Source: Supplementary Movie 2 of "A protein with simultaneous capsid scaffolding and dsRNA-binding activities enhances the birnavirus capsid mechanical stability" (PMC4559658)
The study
The authors use atomic force microscopy (AFM) to probe single particles of infectious bursal disease virus (IBDV), a non-enveloped avian dsRNA virus with a T = 13 capsid about 70 nm across and a shell about 10 nm thick. Purified populations E1 to E6 differ in how many genome segments they package; each segment is dsRNA bound by the protein VP3 (a ribonucleoprotein, RNP). They compare how these populations respond to mechanical stress.

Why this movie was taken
It is the mechanical fatigue test of one E5 particle, which packages four RNPs; Movie 1 is the same test on an E2 particle, with one RNP. The particle sits on graphite in buffer and is scanned over and over in jumping mode at a maximum force of 150 pN, below the breaking force, so imaging and loading are the same act. The view is a single surface rendering of AFM topography with no fluorescent marker; colour probably codes height (not stated). The experiment is described as lasting about 64 min, with scans probably about 4 min apart. No clock or scale bar is visible in the frames supplied.

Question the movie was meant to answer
How do the shape and height of a four-RNP particle respond to repeated low-force loading, and over how many scans?

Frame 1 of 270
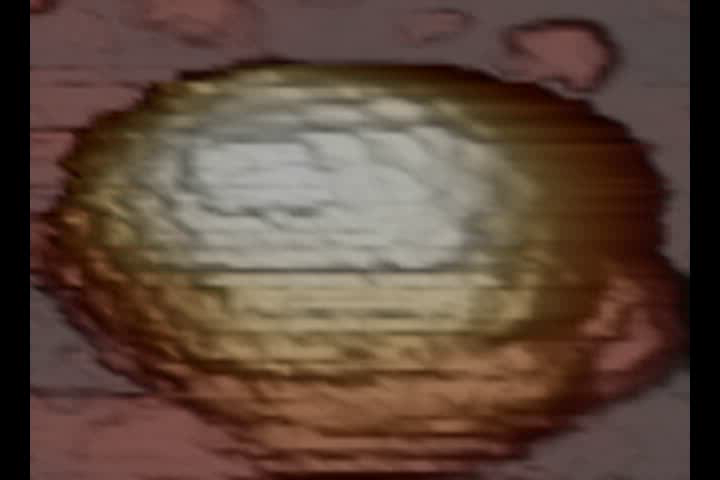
The particle is a single IBDV virion, still standing as a broad, tall dome on graphite as its loading test begins. Its single-layered T = 13 shell is built from VP2, which is known from structural work to form 260 trimers. Inside, this E5 particle carries four dsRNA segments coated with VP3. In infection, the shell must protect this cargo between hosts yet still allow entry into a cell; the RNPs, which carry the viral polymerase VP1, work as transcription units. Packed RNPs may also brace the shell from within, and the experiment probes this: each scan presses the particle many times at up to 150 pN, too little to break it at once but perhaps enough to loosen contacts between subunits cumulatively.

The shell looks largely continuous, with knobs over its crown and shoulder that are probably VP2 trimers or small clusters of them, and no open hole is evident. The crown drops abruptly along one straight scan line. This could be a sudden settling of the particle mid-scan or a jump in tip or feedback, so it is not yet evidence of damage; the next scans should discriminate. Low patches on the graphite, and a lobe against one flank, are probably adsorbed protein.

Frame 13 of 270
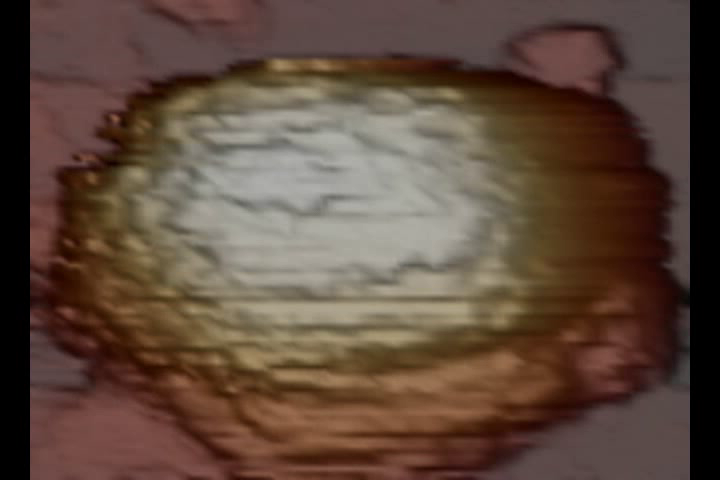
The virion withstands this further round of loading without visible collapse: its shell still forms one tall, continuous dome, and no pit or missing capsomer cluster can be recognised. High crown now continues across the region that lay below the abrupt step in the previous scan. The step was therefore not a lasting collapse of the shell; a tip or feedback jump is the likelier cause, although an elastic dip that recovered remains possible. The broader crown does not mean that the particle grew: its top reads no higher and its width along the scan lines is nearly unchanged, so only the near side has come back up.

The interval shows only one new scan, so it cannot reveal a gradual trend. The VP2 knobs are less distinct and the flank is more ragged, which could reflect loosened subunits or simply poorer tracking by the tip. Four RNPs may be helping to support the shell, but early survival alone cannot show that. A small patch on the graphite has gone, probably weakly bound protein swept away by the tip.

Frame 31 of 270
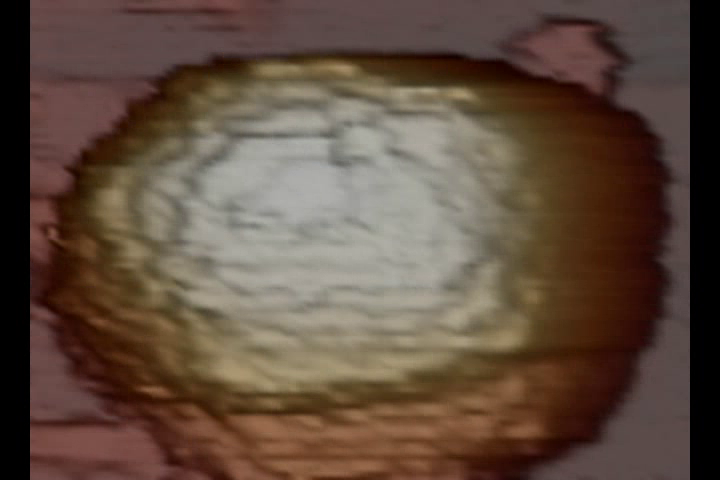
The virion comes through two more scans with its shell still closed and its crown still high, so loading at 150 pN has not yet produced a visible fatigue failure. A straight ledge crosses the near crown in the first of these scans and is gone in the second, which again suits a tip or feedback jump rather than damage. The crown reaches farther toward the near side in each scan, yet it reads no higher and stays equally wide along the scan lines, so slow drift across the lines is likelier than swelling. The ragged flank of the earlier scan has become smooth again, which makes poor tip tracking a better explanation for it than loosened subunits. Knobs are clearer around the crown, and one stands out near its edge; it may be a VP2 cluster, but it is visible in only one scan and no pit lies beside it.

At the base, the lobe against one flank persists through the first new scan and is gone in the second. The tip probably swept away adsorbed protein, since the shell shows no matching gap, though a broader tip trace could also hide it. The four RNPs may be bracing the shell, but its survival so far does not test that.

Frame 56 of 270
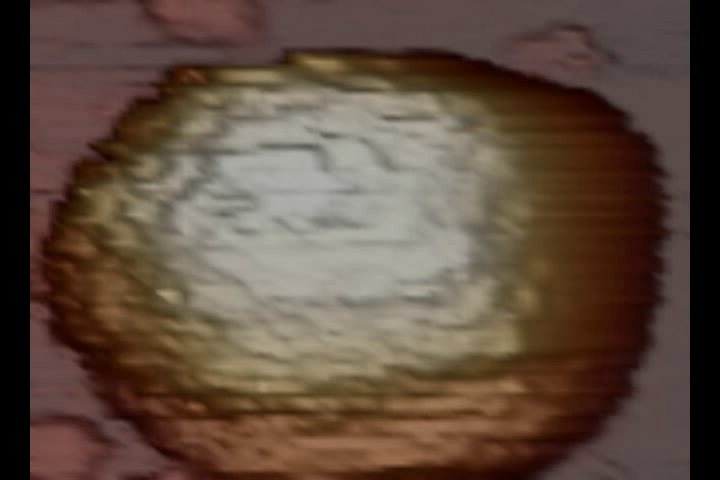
The virion absorbs one more round of loading without failing. Its shell is still a closed, high dome, with no pit or collapsed sector, so any damage to contacts between VP2 trimers remains below what this scan can show. Some fine relief on the crown recurs: a shallow ledge and a cluster of short grooves reappear in nearly the same places, which suggests they belong to the shell rather than to noise, although the ledge's straight part runs along the scan direction and may be exaggerated by it. The knob near the crown's edge no longer stands alone, but a curved border remains there. The VP2 cluster may have shifted slightly or simply been traced differently; a lost trimer would be expected to leave a gap, and none is resolved.

Protein on the graphite is less stable: one patch beside the particle has shrunk and others look rounder or newly deposited, probably moved by the tip. The shell thus holds together under contacts that rearrange its loosely bound surroundings.

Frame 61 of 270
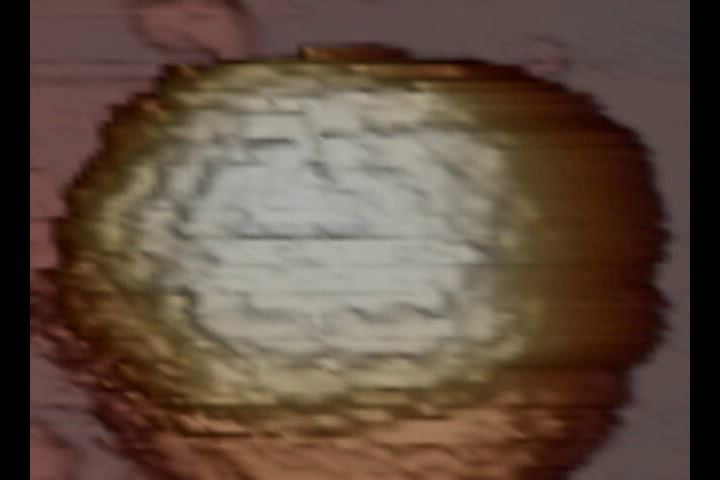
The virion takes another round of loading with its shell still closed and its crown high, but its surroundings change at the foot of one flank. Low, knobby material now fringes the base there, where the previous scan showed a cleaner edge against the graphite. It is probably loose protein pushed up against the particle by the tip, as with the lobe seen earlier. VP2 shed from the lower shell is possible, but no matching gap is resolved; a changed tip contact could also roughen that edge.

Just above, the groove bordering the crown is sharper, while a small knob beside it persists from the last scan. This could mean slight settling between neighbouring VP2 clusters, or simply crisper tracing. The crown's ledge is again recognisable, so the surface is broadly preserved. The straight line across the crown follows the scan direction and is not a crack. Later scans must show whether the groove deepens.

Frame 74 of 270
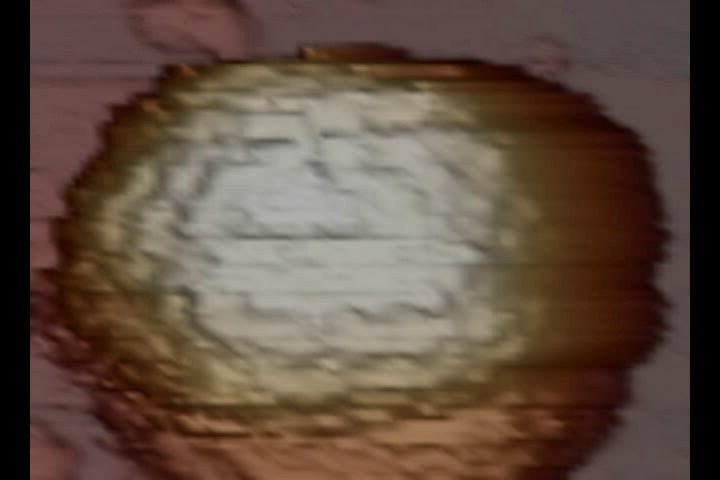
The virion shows no change over this interval, because the movie is still holding the same scan: every groove and knob, and even the line-by-line raggedness of the flank, repeats exactly. A fresh scan would be expected to differ at least in its tracing noise, so no further round of loading is recorded here. The identical picture therefore says nothing about how well the VP2 shell or its four RNPs resist fatigue.

For the same reason, the sharper groove bordering the crown and the knobby material at the foot of one flank have not been confirmed by a second measurement. Slight settling between VP2 clusters, loose protein pushed against the base and altered tip contact all remain possible until the next scan.

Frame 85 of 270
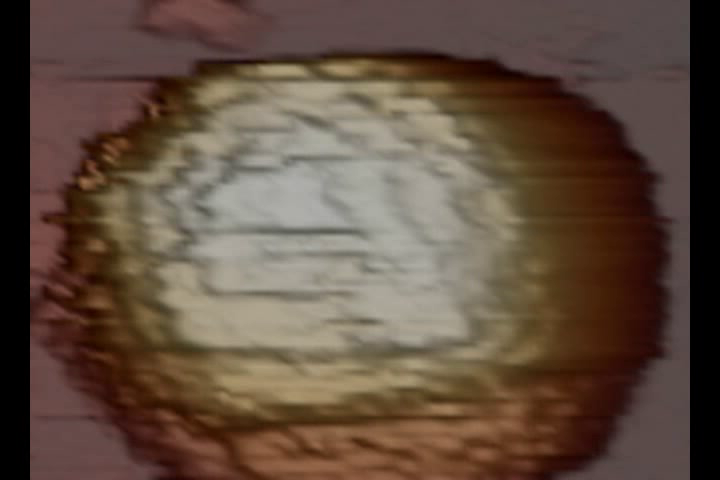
The virion survives one more round of loading with its shell closed, but part of its crown may now have settled slightly. A sector of the near side reads a little lower than the crown next to it. Along the same scan lines the neighbouring surface stays high, and the ledges stop partway across, whereas a simple feedback jump would usually shift the whole line. A few VP2 trimers could be yielding inward while the RNPs and intact neighbours hold up the rest, but a brief tip effect is still possible, since the ledges' straight edges follow the scan direction. No pit is resolved.

The groove and knob that sharpened beside the crown in the last scan are not retraced in the same form, which weakens the idea of a crack deepening there. Small, spiky lumps now line another part of the same flank. They are probably loose protein dragged by the tip or unstable contact on the steep side; shed VP2 cannot be excluded. Only one new scan supports these changes.

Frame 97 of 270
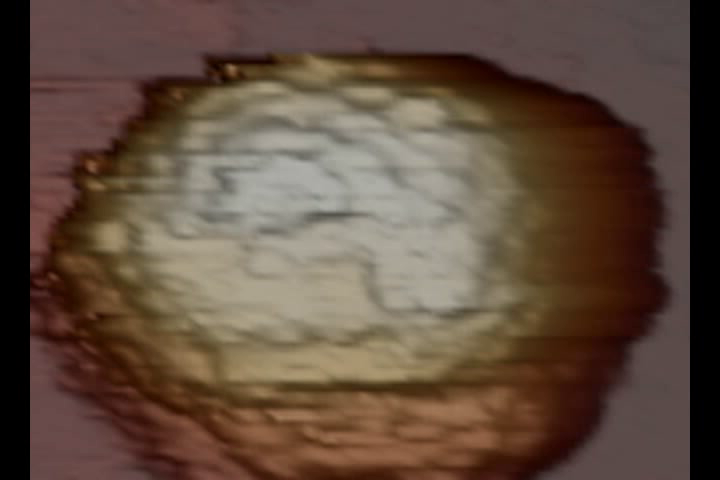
The virion's crown now appears to be giving way locally: the sector that read slightly low in the last scan is low again and broader, while the rest of the dome stays high. Its border has also changed. The straight ledges are replaced mostly by an irregular edge that turns and cuts across several scan lines, leaving a high lobe beside the lowered area. A feedback jump would hardly draw that shape, so a real settling of the shell becomes more likely. A group of VP2 trimers has probably sunk inward or lost its outermost parts as their contacts weakened, with the RNPs perhaps limiting the drop. A slight roll of the particle remains possible, and no hole is resolved.

The spiky lumps along the flank have mostly gone, as has the patch of protein on the graphite, which favours loose material swept away by the tip. Only one new scan is shown, so whether the settling is permanent remains open.

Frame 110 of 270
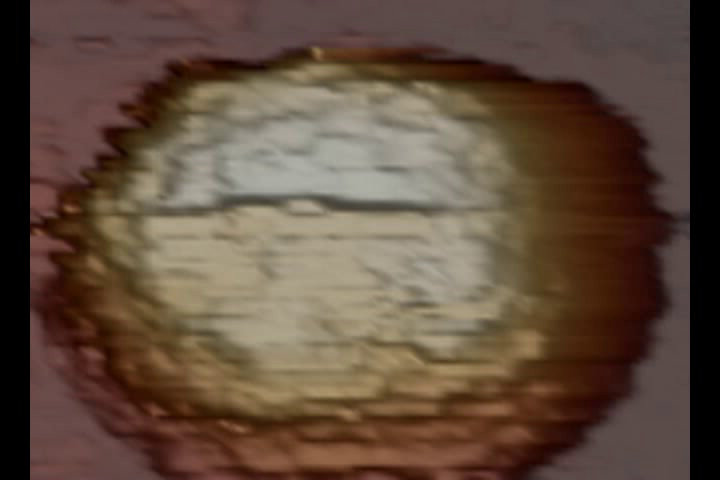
The virion still stands as a closed dome after one more scan, but the near half of its crown now reads low across almost its full width. The high lobe that bounded the lowered sector in the last scan is mostly gone, leaving only a slightly raised, finely broken patch. One possibility is that the weakness has spread to neighbouring VP2 trimers and the shell yielded suddenly mid-scan, with the RNPs probably limiting the drop.

The main step, however, runs almost along a scan line, and a faint line continues onto the graphite on both sides, so a jump in tip or feedback probably contributes. The graphite itself shows no comparable height change, so a simple whole-line offset does not explain everything; a brief rise in force could press only the soft particle.

The lobe's irregular border was not retraced, so my last note gave it too much weight as evidence of a fixed local defect. Low readings on the near side do recur, but no hole is resolved; if the far crown drops next, lasting settling becomes more likely.

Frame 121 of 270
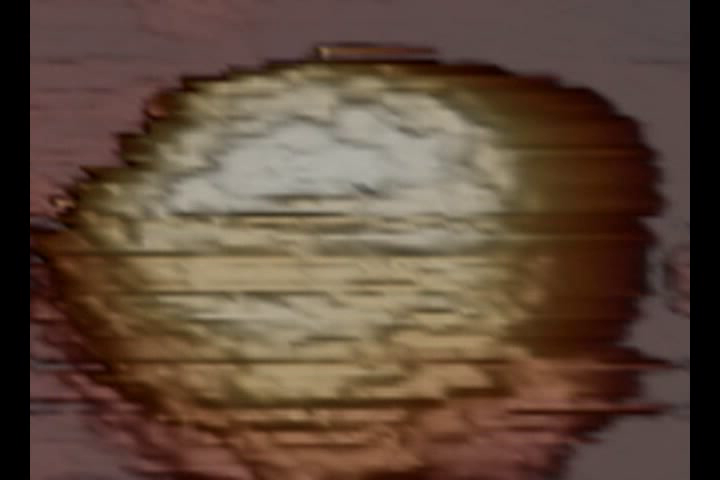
The virion's near side now appears to be giving way more gradually, while its far crown stays high. The single abrupt step of the last scan is replaced by several short ledges descending toward the near flank, and that side reads low once more. Such repeated lowering makes local yielding of the VP2 shell more likely than one isolated feedback jump, with the RNPs perhaps still supporting the rest. My last test was too strict: local damage could be lasting without the far crown dropping.

At the near flank's base, part of the steep wall has given way to a low, knobby apron, from which streaks run along the scan direction onto the graphite. The tip is probably dragging weakly held material, which could be VP2 shed from the weakened shell or adsorbed protein; RNP release cannot be identified. Unstable tip contact during these lines could also exaggerate the ledges. No open hole is resolved.

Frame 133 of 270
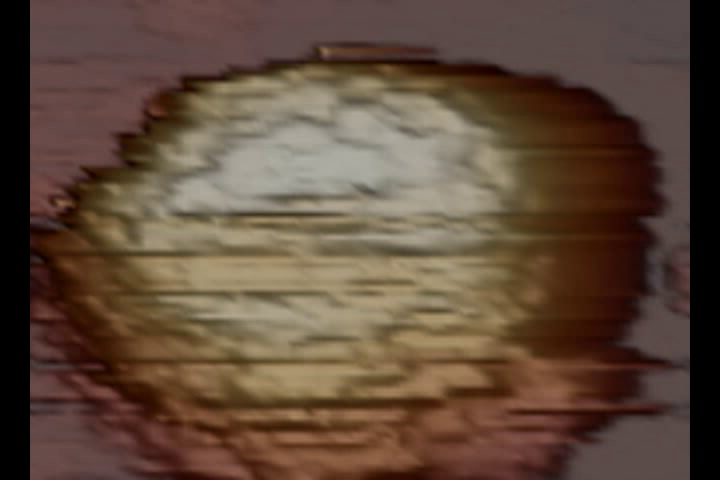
The virion shows no new response here, because the movie is still holding the scan described in the last note. The ledges across the near side, the high far crown, the knobby apron at the base and even the streaks trailing onto the graphite all repeat exactly. A particle being loaded again would at least be traced with different line noise, and loosely held material would be expected to shift under the tip, so no further round of loading is recorded.

The apron and the graded lowering of the near side therefore still rest on a single scan, and their persistence here is not evidence of lasting damage. If the VP2 shell has really lost material at that flank, the next scan should find the wall low again in the same place. If adsorbed protein or unstable tip contact is responsible, the steep wall could reappear.

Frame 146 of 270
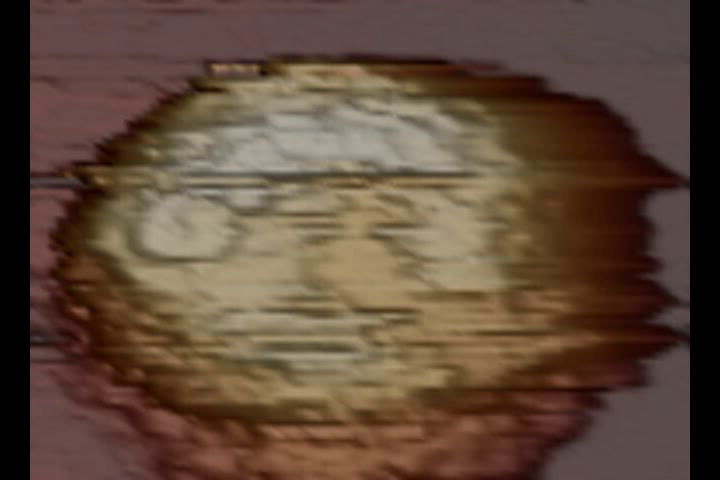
The virion's shell now appears to be failing locally: a shallow depression has opened in its crown and runs down toward one near flank. Higher surface borders it on both sides along the same scan lines, and its edges turn across many lines, so a feedback jump cannot easily explain it. VP2 trimers there have probably sunk inward or come away as repeated loading weakened their contacts. The floor stays far above the graphite, so something still supports it, perhaps the packed RNPs beneath, though neither RNPs nor a full-thickness hole can be identified.

The far crown stays high, but its straight lower border continues as a streak onto the graphite, so a tip jump probably exaggerates that step. A rounded lobe beside the depression may be surviving or displaced VP2, or loose material.

The low, knobby apron recurs at the near base, which favours lasting loss or spreading of material there over a brief tip effect. Only one new scan shows the depression.

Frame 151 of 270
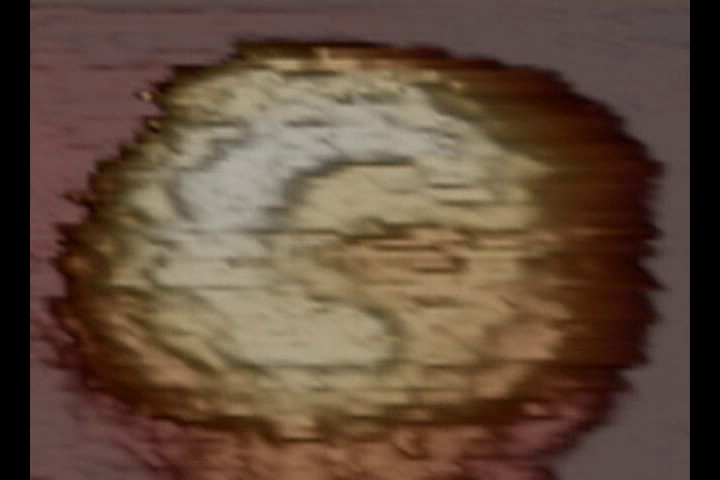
The virion's local failure is confirmed by a second scan: the depression in its crown recurs, and has deepened and opened onto one side. Shell that stood as a higher border there in the last scan now reads low, while the rest of the crown forms a C-shaped rim around the gap. Contacts between VP2 trimers have probably failed outward from the first weak spot, since trimers beside a gap have fewer neighbours to hold them. They may have come away or sunk inward. The rim's edges curve across many scan lines, which argues against a feedback jump.

Not all of the rim was simply left standing: its back and near arm read higher than the same area did in the last scan. Part of the earlier lowering of the near side was therefore elastic, or a tip effect, and not lost shell.

The damaged area is stepped, with a lower patch inside a shallower terrace, yet its floor stays well above the graphite. The packed RNPs could be holding it up, but remaining shell could too, and no released RNP is recognisable. The rounded lobe I thought might be displaced or loose material now merges with the rim, so it was more likely surviving shell. The apron persists at the near base.

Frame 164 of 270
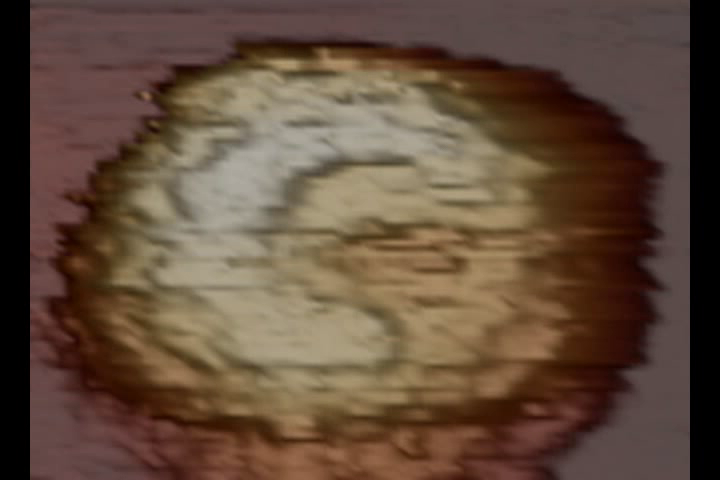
The virion shows no further response here, because the movie is still holding the scan described in the last note. The C-shaped rim, the stepped gap inside it and even the tracing noise on the steep flank all repeat exactly, so no new round of loading is recorded. The unchanged floor of the gap therefore cannot be read as a pause in the damage, or as proof that the RNPs are holding the shell up.

The depression itself has been seen in two separate scans, but its opening onto one side still rests on one. The next scan should help to separate the possibilities. If VP2 trimers at the gap's edge are poorly held, the rim should retreat further from there. If the packed RNPs or remaining shell resist the tip, the floor should stay well above the graphite even as the rim is lost.

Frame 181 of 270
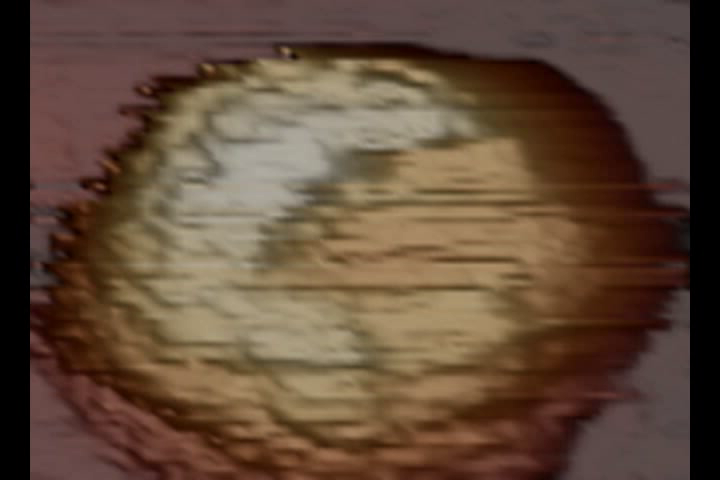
The virion's shell keeps failing outward from the gap over two more scans, as expected if VP2 trimers at a broken edge are poorly held. In the first scan the far rim is narrowed from its inner side, although its outer edge stays nearly as high. In the second, the shallower terrace under that rim sinks almost to the level of the low patch, so the low floor now spans much of the gap. The near arm of the C has also shrunk and the far rim ends sooner at the open side, leaving a high crescent along the opposite side with a ragged, oblique wall.

Not every low reading is damage. Part of the crescent's back, and part of the narrowed far rim, stand higher again in the second scan, so they were probably pressed down or mistraced rather than lost.

The floor still lies well above the graphite, consistent with packed RNPs bearing the load, although remaining shell could do so too. Streaks along the scan lines reach past both flanks, probably from loose material or unstable tip contact; none is identifiable as RNP.

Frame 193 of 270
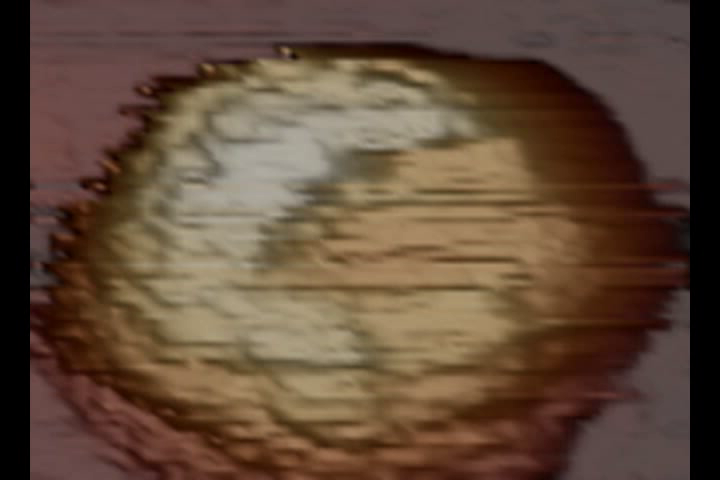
The virion shows no new response here, because the movie is still holding the second scan described in the last note. The high crescent, its ragged oblique wall, the low floor beside it and even the toothed tracing along the steep flank all repeat exactly, so no further round of loading is recorded. The crescent's persistence therefore does not show that the surviving VP2 trimers have found a stable arrangement.

The gap itself is well supported by several scans, but the spread of the low patch across its floor still rests on this one. If the crescent's trimers are weakly held along their broken edge, the next scan should find it narrower. If the floor is braced by packed RNPs, or by shell pressed down onto them, it should stay well above the graphite; a sharp drop would suggest that this support had collapsed or been lost.

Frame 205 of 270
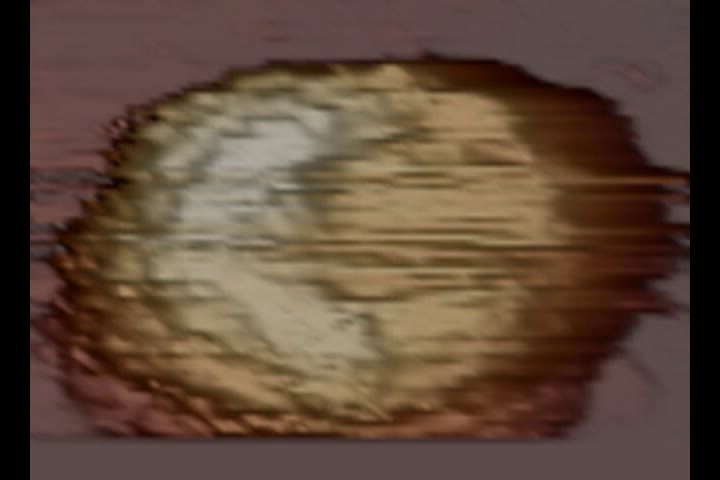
The virion's shell erodes further in the one new scan shown: the far arm of the crescent has been cut back to a lower, broken slope, leaving the highest surface as a shorter ridge along the opposite flank. This fits the expectation that VP2 trimers along a broken edge, with fewer neighbours to hold them, yield next. The near arm persists as an oblique ridge, so the retreat is uneven.

The floor has not dropped sharply. It forms a broad, fairly even plateau well above the graphite, so something inside still carries the load: perhaps packed RNPs, perhaps shell pressed down onto them. The lower patch I described across its middle is not retraced as clearly, so part of that lowering was probably reversible or a tip effect.

Stronger streaks on both flanks may reflect dragged material or unstable tip contact; no RNP can be identified. The straight cut across the near base is probably missing scan lines, not lost protein.

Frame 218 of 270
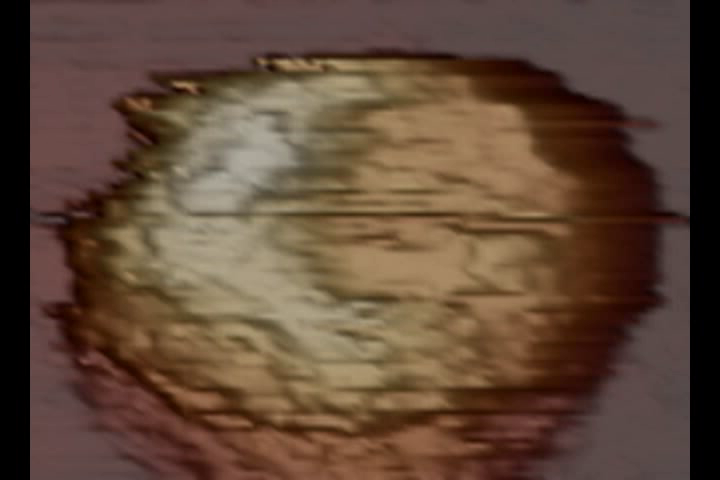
The virion's gap now deepens more evenly: in the one new scan shown, its floor reads modestly lower across most of its width, while the shell around it stays high as a curved ridge. VP2 or packed RNP under the floor has probably been compacted or worn away by the tip; the graphite reads the same as before, so a change of height scale is unlikely. The floor is still a broad plateau far above the graphite, so its support is yielding gradually, not collapsing. A small raised patch with a crooked border near the open side could be surviving shell, cargo or displaced protein.

The ridge loses some of its highest surface but keeps its near arm. Its far arm is cut back further: a paler strip still runs along that edge, but it reads lower than before along most of its length. Two scans in a row have now lowered the far arm, which makes lasting loss or settling of VP2 there more likely than mistracing. Streaks are fewer, which suggests steadier tip contact or less loose material. The knobby apron continues past the earlier straight cut, supporting missing scan lines there.

